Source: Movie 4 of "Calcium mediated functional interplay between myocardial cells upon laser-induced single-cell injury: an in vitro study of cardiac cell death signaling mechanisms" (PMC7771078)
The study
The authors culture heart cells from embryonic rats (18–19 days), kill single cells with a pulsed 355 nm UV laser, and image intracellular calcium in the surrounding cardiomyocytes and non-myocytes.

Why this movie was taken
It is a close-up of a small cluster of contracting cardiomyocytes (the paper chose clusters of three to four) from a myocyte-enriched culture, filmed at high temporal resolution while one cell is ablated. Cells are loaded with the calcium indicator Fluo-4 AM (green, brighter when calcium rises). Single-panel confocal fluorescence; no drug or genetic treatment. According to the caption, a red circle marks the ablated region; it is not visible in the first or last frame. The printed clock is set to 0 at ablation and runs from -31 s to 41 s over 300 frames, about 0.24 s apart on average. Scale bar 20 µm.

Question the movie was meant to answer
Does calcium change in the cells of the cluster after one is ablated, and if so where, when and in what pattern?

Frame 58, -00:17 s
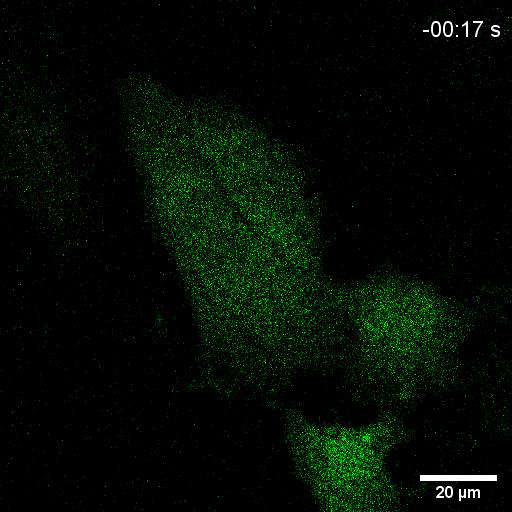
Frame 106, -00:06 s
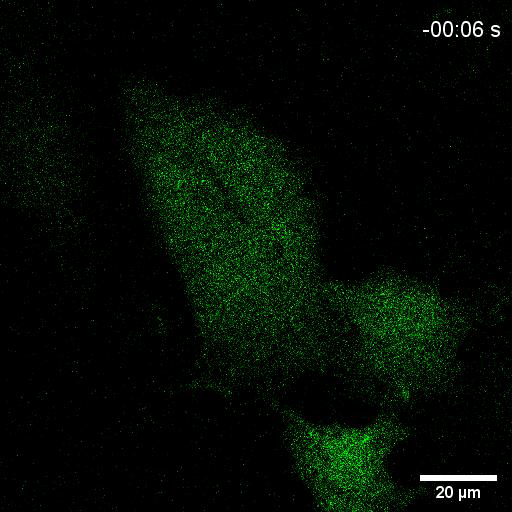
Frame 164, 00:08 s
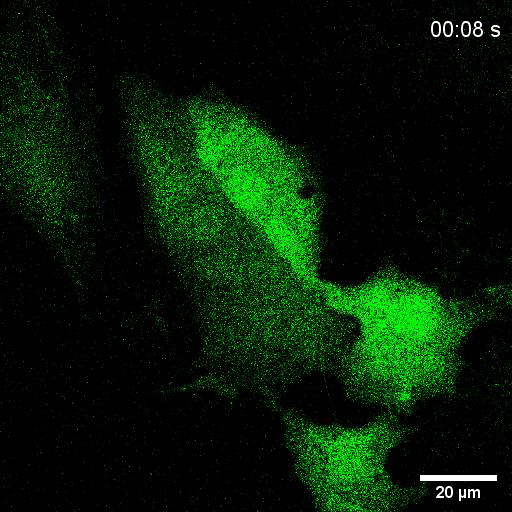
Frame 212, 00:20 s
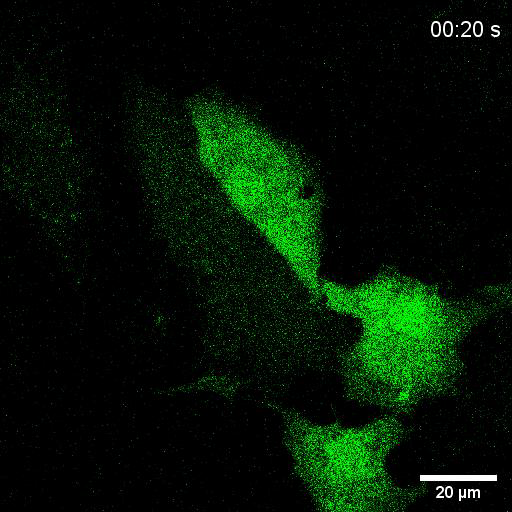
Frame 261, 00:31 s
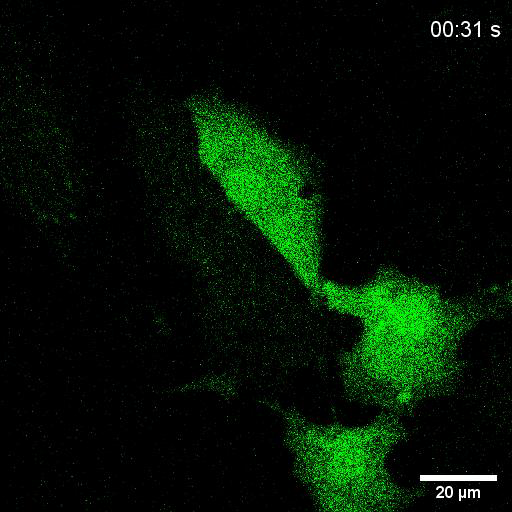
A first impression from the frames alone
Neighbours respond in two separable steps: a shared jump, then a slower local rise that the lower cell lacks. Within about half a second the rounder and lower cells jump by over half together, before the front crossing the ablated cell could reach them. The rounder cell rises again, to over threefold, only after the wave arrives beside it, while the lower cell just creeps to roughly 1.8-1.9 times baseline. The first step behaves like shared depolarisation of coupled cells and the second like a diffusing messenger such as calcium or IP3. That assignment is inference, since Fluo-4 reports neither voltage nor IP3. If right, electrical and chemical injury signals reach different sets of neighbours in one cluster.

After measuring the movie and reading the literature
Killing one heart cell stalls its neighbours' beat
When one heart cell in a small cluster is killed by laser, the three cells joined to it brighten together within half a second and do not relax, and two of those three, plus one cell outside the beating group, then receive a later and larger calcium rise.

Cultured heart cells that touch share voltage, so they beat together. This movie kills one cell of such a group and follows calcium in the rest. Nothing here records voltage or blocks a channel, so what follows is a pattern in calcium with an inferred cause.

Within two frames of ablation the three joined neighbours (3 of 3), and the ablated cell itself far from the wound, brighten together by about 40-55%. The bright wave inside the ablated cell reaches its far end only at f132-133, so the first step is not that wave. The rounder cell stays level until f133, then climbs to about 3.5-fold, first on the side facing the ablated cell and 2-3 frames later 27 um further on. The partner also has a large wave, at f131-135. The lower cell has none; it creeps from 1.44 to 1.85 over about 10 s. So the large second rise is seen in 2 of 3 joined neighbours.

Two facts change the reading. The joined cells share spontaneous blips before ablation (f92, f124) and the left cell does not; the left cell also has no lasting first step, though nearer than the lower cell (its 7-8% flicker at f129-131 is small and gone by f133). And the left cell does rise, from f134, across a dark gap. A signal outside the cells, or an unseen contact, is therefore a live alternative to gap-junction calcium or IP3 for step two.

Movie 5, another beating cluster, shows a shared jump in 5 of 5 beating regions at 0.97-1.12 times their own beat and no jump in 1 of 1 non-beating cell, which rises about 3 s later. But that jump begins before printed zero, at the time the next beat was due. It supports a beat that fails to relax, not a step fired by the wound. All five regions also rise later, so the missing second step is not repeated. In Movie 4 the step is larger than the recorded blips, against the simple idea of a held beat. Non-myocyte Movies 2 and 3 show no comparable shared step, though Movie 2 is slowly sampled. Movie 1 cannot decide.

Shared depolarisation is the best reading of step one; the messenger of step two is undecided. The source paper shows these frames in Fig. 7a but describes only sequential diffusion. Coupled depolarisation with calcium plateaus is known in neurons. This is a new case of a known kind, from one fully resolved cluster.

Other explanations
(a) ATP or another extracellular factor drives step 2 (about 0.35). For: left cell, across a dark gap and not beating with the cluster, rises at f134 as a wave from its near side. Against as sole cause: the lower cell, 49 um away against 40 um, shows no wave; receptors or cell type could explain that, and n is one cell each.
(b) A natural beat starts step 1. In Movie 5 beats recur about every 9 file frames (f109, 118, 127), so f136, where the rise begins, is the expected next beat; in Movie 1 the last beat is f85 and the rise at f99 is near the next one expected. In these two movies the start may simply be a beat (about 0.6), and what is unusual is that it does not relax. In Movie 4 blips are at f92 and f124 and the step is at f129, so a scheduled beat is less likely (about 0.2), from two blips only.
(c) Gain or UV-light artefact: under 0.05; the step lasts, and the left cell returns to baseline by f133.
(d) One wave ordered by distance: under 0.05; the far end of the ablated cell steps before the front arrives.
(e) Laser pressure or stretch on all cells: about 0.07; the left cell is nearer than the lower cell yet has no lasting step.
(f) The lower cell receives step 2 late and weakly: open; it creeps from 1.44 to 1.85 over about 10 s.

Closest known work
Nearest opened: PMC10673841 (passages). Poking one cultured neuron gives calcium plateaus in target and about a third of neighbours, with recorded depolarisation, L-type entry and gap-junction spread. Same: local injury-like stimulus, depolarisation with calcium plateau in coupled neighbours. Different: neurons, no killing, no shared step separated from a later wave.
PMC7771078 (opened): same data; only the slow sequential part is described.
PMC5640625 (opened, passages): astrocyte waves have a proximal gap-junction part and a distal ATP part, like the two candidates for step 2; no electrical step.
Search abstracts only, not opened: PMC7758443 (model of coupled myocytes), PMC3629559 (fly wound calcium flash through gap junctions), PMC13614382 (fast depolarisation after injury in plant roots).
Injury current and healing-over in heart muscle are established knowledge, not opened. What is left as new: the two steps resolved in one myocyte cluster, with the first following the beating group. Nine searches, a limited check.

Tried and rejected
Gain change, duplicate frames, saturation: none explains step 1. Single distance-ordered wave: rejected.
Sharing of the partner's late 2-3 s oscillation with rounder and lower cells: correlations -0.28 to 0.21 over lags; no evidence that the cells are still coupled then. If they are uncoupled, the long hold in rounder and lower cells cannot be put down to continuing electrical coupling to the wound.
Movie 1 as a repeat: rejected; the rise starts about 2 s before printed zero, at about the next beat, and keeps rising everywhere to 200 um. The normalised version was truncated after one ring.
Movies 2 and 3 as controls: distance-graded, but Movie 2 is sampled at about 0.9 s and could not resolve a half-second step near the wound (its 130-200 um rings stay at 1.00 for the first frames), and Movie 3 shows a 1-4% rise in most rings at printed zero, within about 1-2 sd, far below the 40-55% in Movie 4.

